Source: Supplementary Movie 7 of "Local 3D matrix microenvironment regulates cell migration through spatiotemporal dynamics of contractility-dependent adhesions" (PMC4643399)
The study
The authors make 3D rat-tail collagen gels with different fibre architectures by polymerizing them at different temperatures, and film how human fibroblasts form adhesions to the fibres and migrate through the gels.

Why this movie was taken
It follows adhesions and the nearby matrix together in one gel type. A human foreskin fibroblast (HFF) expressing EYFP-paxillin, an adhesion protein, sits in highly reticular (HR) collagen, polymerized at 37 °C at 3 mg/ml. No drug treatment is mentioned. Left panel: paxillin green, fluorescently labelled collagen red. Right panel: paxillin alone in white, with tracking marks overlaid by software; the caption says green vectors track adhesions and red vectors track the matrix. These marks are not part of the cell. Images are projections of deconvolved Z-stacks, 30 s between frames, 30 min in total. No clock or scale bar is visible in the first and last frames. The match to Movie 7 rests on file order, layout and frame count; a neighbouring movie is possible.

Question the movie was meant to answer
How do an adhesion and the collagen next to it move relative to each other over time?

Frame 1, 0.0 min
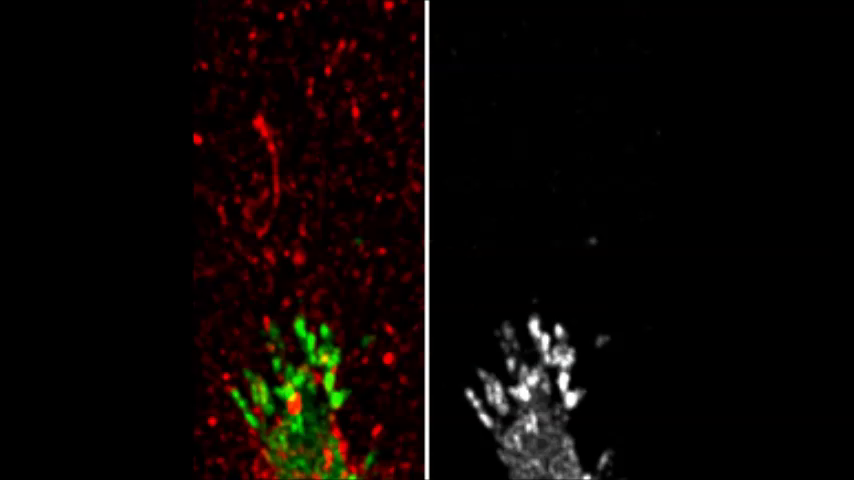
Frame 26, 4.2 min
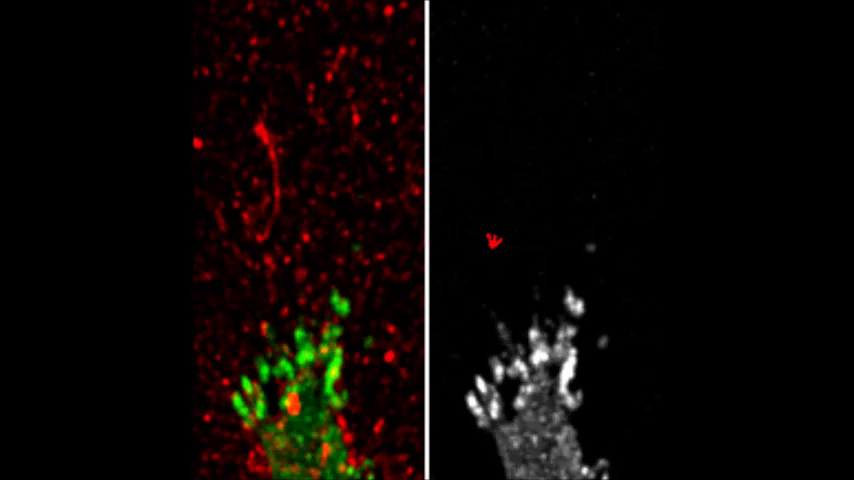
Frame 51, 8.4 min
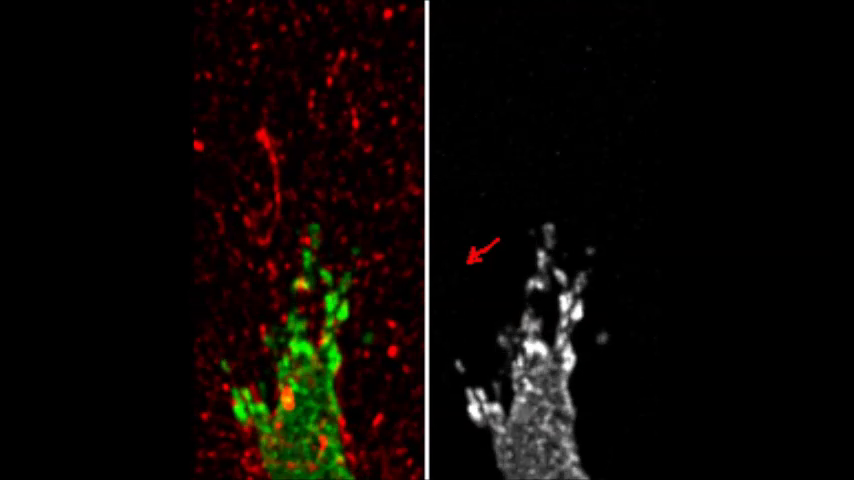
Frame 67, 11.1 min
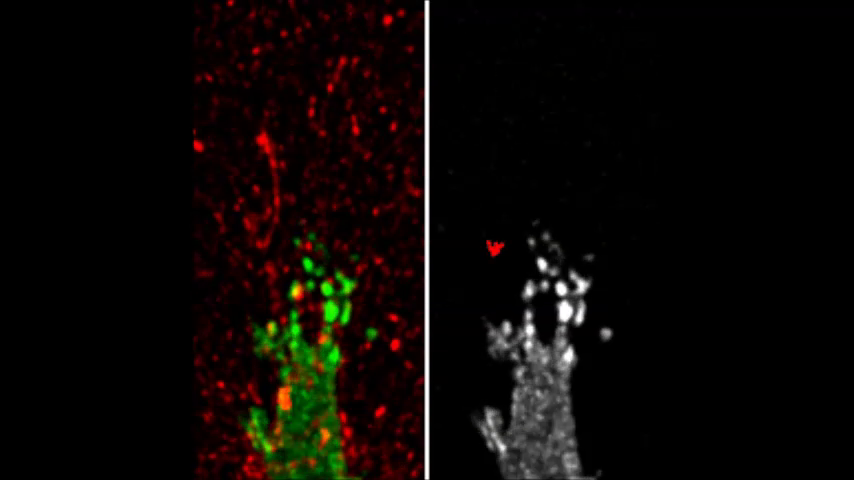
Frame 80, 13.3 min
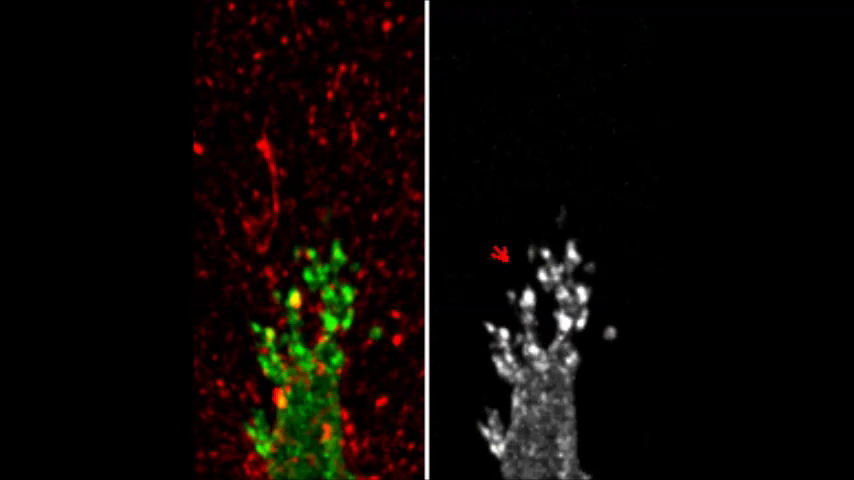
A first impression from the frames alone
Collagen is drawn in before a clear paxillin plaque can be seen on it. Seen: the punctum ahead of the central plaques moves toward the cell faster than surrounding collagen during the first minutes, when only a very faint paxillin strand reaches toward it. Paxillin gathers over the punctum only from about 7.4 min. Inference: a thin, paxillin-poor process, perhaps filopodial, may pull first and reinforce the contact later. Paxillin brightness would then mark strengthening of a contact rather than first grip.

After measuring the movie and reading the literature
Collagen moves before visible adhesion forms there
In one cell, one speck of collagen a few micrometres ahead moved toward the cell about twice as fast as its neighbours for roughly five minutes before the adhesion protein paxillin became visible on it, but this film cannot show what pulled it.

A fibroblast in collagen pulls the matrix toward itself. Can it pull a fibre before a visible paxillin adhesion is there? The decisive test, motion onset against paxillin onset, could not be run: motion was already under way in frame 1, and Movie 6, the same cell, starts no earlier.

What is seen is one event in one cell. The punctum moved 12.5 px toward the cell in six 30 s steps while neighbours moved about 3-5.5 px. Far-field collagen also shifted about 5 px, so part is drift or creep. The excess over local collagen was 8.6 px, about six robust SDs, second of 723 overlapping windows. Paxillin there stayed near background until about 5 min and became strong around 8 min; the reader's 7.4 min is late for first arrival. A very dim strand lay on the same axis, faded in steps 6-8, and cannot be shown to reach the punctum.

The cause is untested. Visible collagen between punctum and cell moved about half as far, and the punctum's steps correlate poorly with the plaque tip's (r = 0.20), which argues against simple towing. But the plaque tip slid back 8 px in the same interval, an unlabelled or out-of-plane fibre could link them, and the punctum dimmed and re-brightened as if changing depth. Paxillin images are filtered and average-subtracted, so paxillin absence is not established. There is no membrane or actin marker.

Beyond this punctum there is only a small average tendency. Distance-matched, sites that later gain paxillin moved 1.2 px more in this cell (20 of 126 sites, p = 0.012) and 0.7 px more in one FB16 cell (68 of 806, p = 0.034); sites are not independent. None of the other 20 HR sites averaged above 3 px, so the strong case did not repeat here, though 25% of FB16 sites did against 6% of controls. Stronger pulling in the cell's path would explain this equally well.

The paper partly has it: Supp Fig 5 plots ECM motion before an adhesion appears in this cell and an FB16 cell, and Fig 2f shows thin actin processes extending while collagen is drawn in. Fibroblast processes pulling collagen are known, and in 2D paxillin arrives about 4 s before traction, against grip without paxillin.

The motion-before-visible-paxillin order is real at this site; paxillin-free first grip remains a possibility.

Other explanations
1) A fibre, out of plane or unlabelled (about 2-4% of collagen is labelled), links the punctum to an existing plaque. For: the plaque tip slides back in the same interval, y 316 to 324 over u0-u6. Against: no linking fibre visible; the punctum moves farther (12.5 vs 8 px); low step correlation; intermediate collagen moves about 6 px. About 33%; not excluded, and it is the reader's own refuting condition.

2) Apparent motion of a tilted or moving fibre shifting through the stack. For: dimming then brightening, projected images. Against: smooth one-directional motion that continues once the plaque has formed. About 17%.

3) Drift, creep, bleed-through or tracking noise. Drift explains about 5 of 12.5 px, not the local excess. Bleed-through is unlikely: bright plaques show no matching red. About 5%.

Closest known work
Nearest is the source, PMC4643399 (opened by passages and figures): it plots ECM motion before an adhesion appears in this very cell, and states that contraction pulls anterior fibrils toward the cell while filopodial actin structures extend. Left as new: only the local excess over neighbours and its order against visible paxillin at one punctum.
PMC2764386 (opened, passages): fibroblast pseudopods pull individual collagen fibres in 3D gels; no adhesion marker, 10-15 min frames.
PMC8009661 (opened, passages): 2D traction; paxillin recruited about 4 s before traction onset, the opposite order, with far better timing.
PMC6158345 (opened, passages; review): unclear whether filopodial actin bears or generates force.
PMC6689027, PMC4167701 and PMC5668372 (abstract openings only): filopodia adhesions under pulling force, filopodia adhesion maturation, and platelet filopodia pulling fibrin.

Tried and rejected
Tests the claim needs that could not be run: motion onset against paxillin onset (motion precedes frame 1, and Movie 6 starts no earlier); membrane, actin or integrin label at the punctum (none in this movie); raw stacks to exclude dim paxillin or a fibre out of plane (not supplied).

Run: distance-matched permutation of whether excess motion precedes paxillin. HR, ahead of the cell, without this punctum: +1.19 px, 20 of 126 sites, one-sided p = 0.012; with it, +1.44 px, 21 of 127, p = 0.002; but >3 px in 0 of the 20 later-paxillin sites against 5% of the rest. FB16: +0.72 px, 68 of 806, p = 0.034; >3 px in 25% vs 6%. Neighbouring sites and successive windows are not independent, so p values are optimistic, and ordinary stronger pulling in the cell's path would give the same result. Unmatched HR medians differ little, 0.42 vs -0.15 px.

Individual windows such as (345,238) and (254,234) exceeded 3 px, but not after averaging by site. The first Movies 8 and 5 script gave no output; Movie 5 was not rerun.

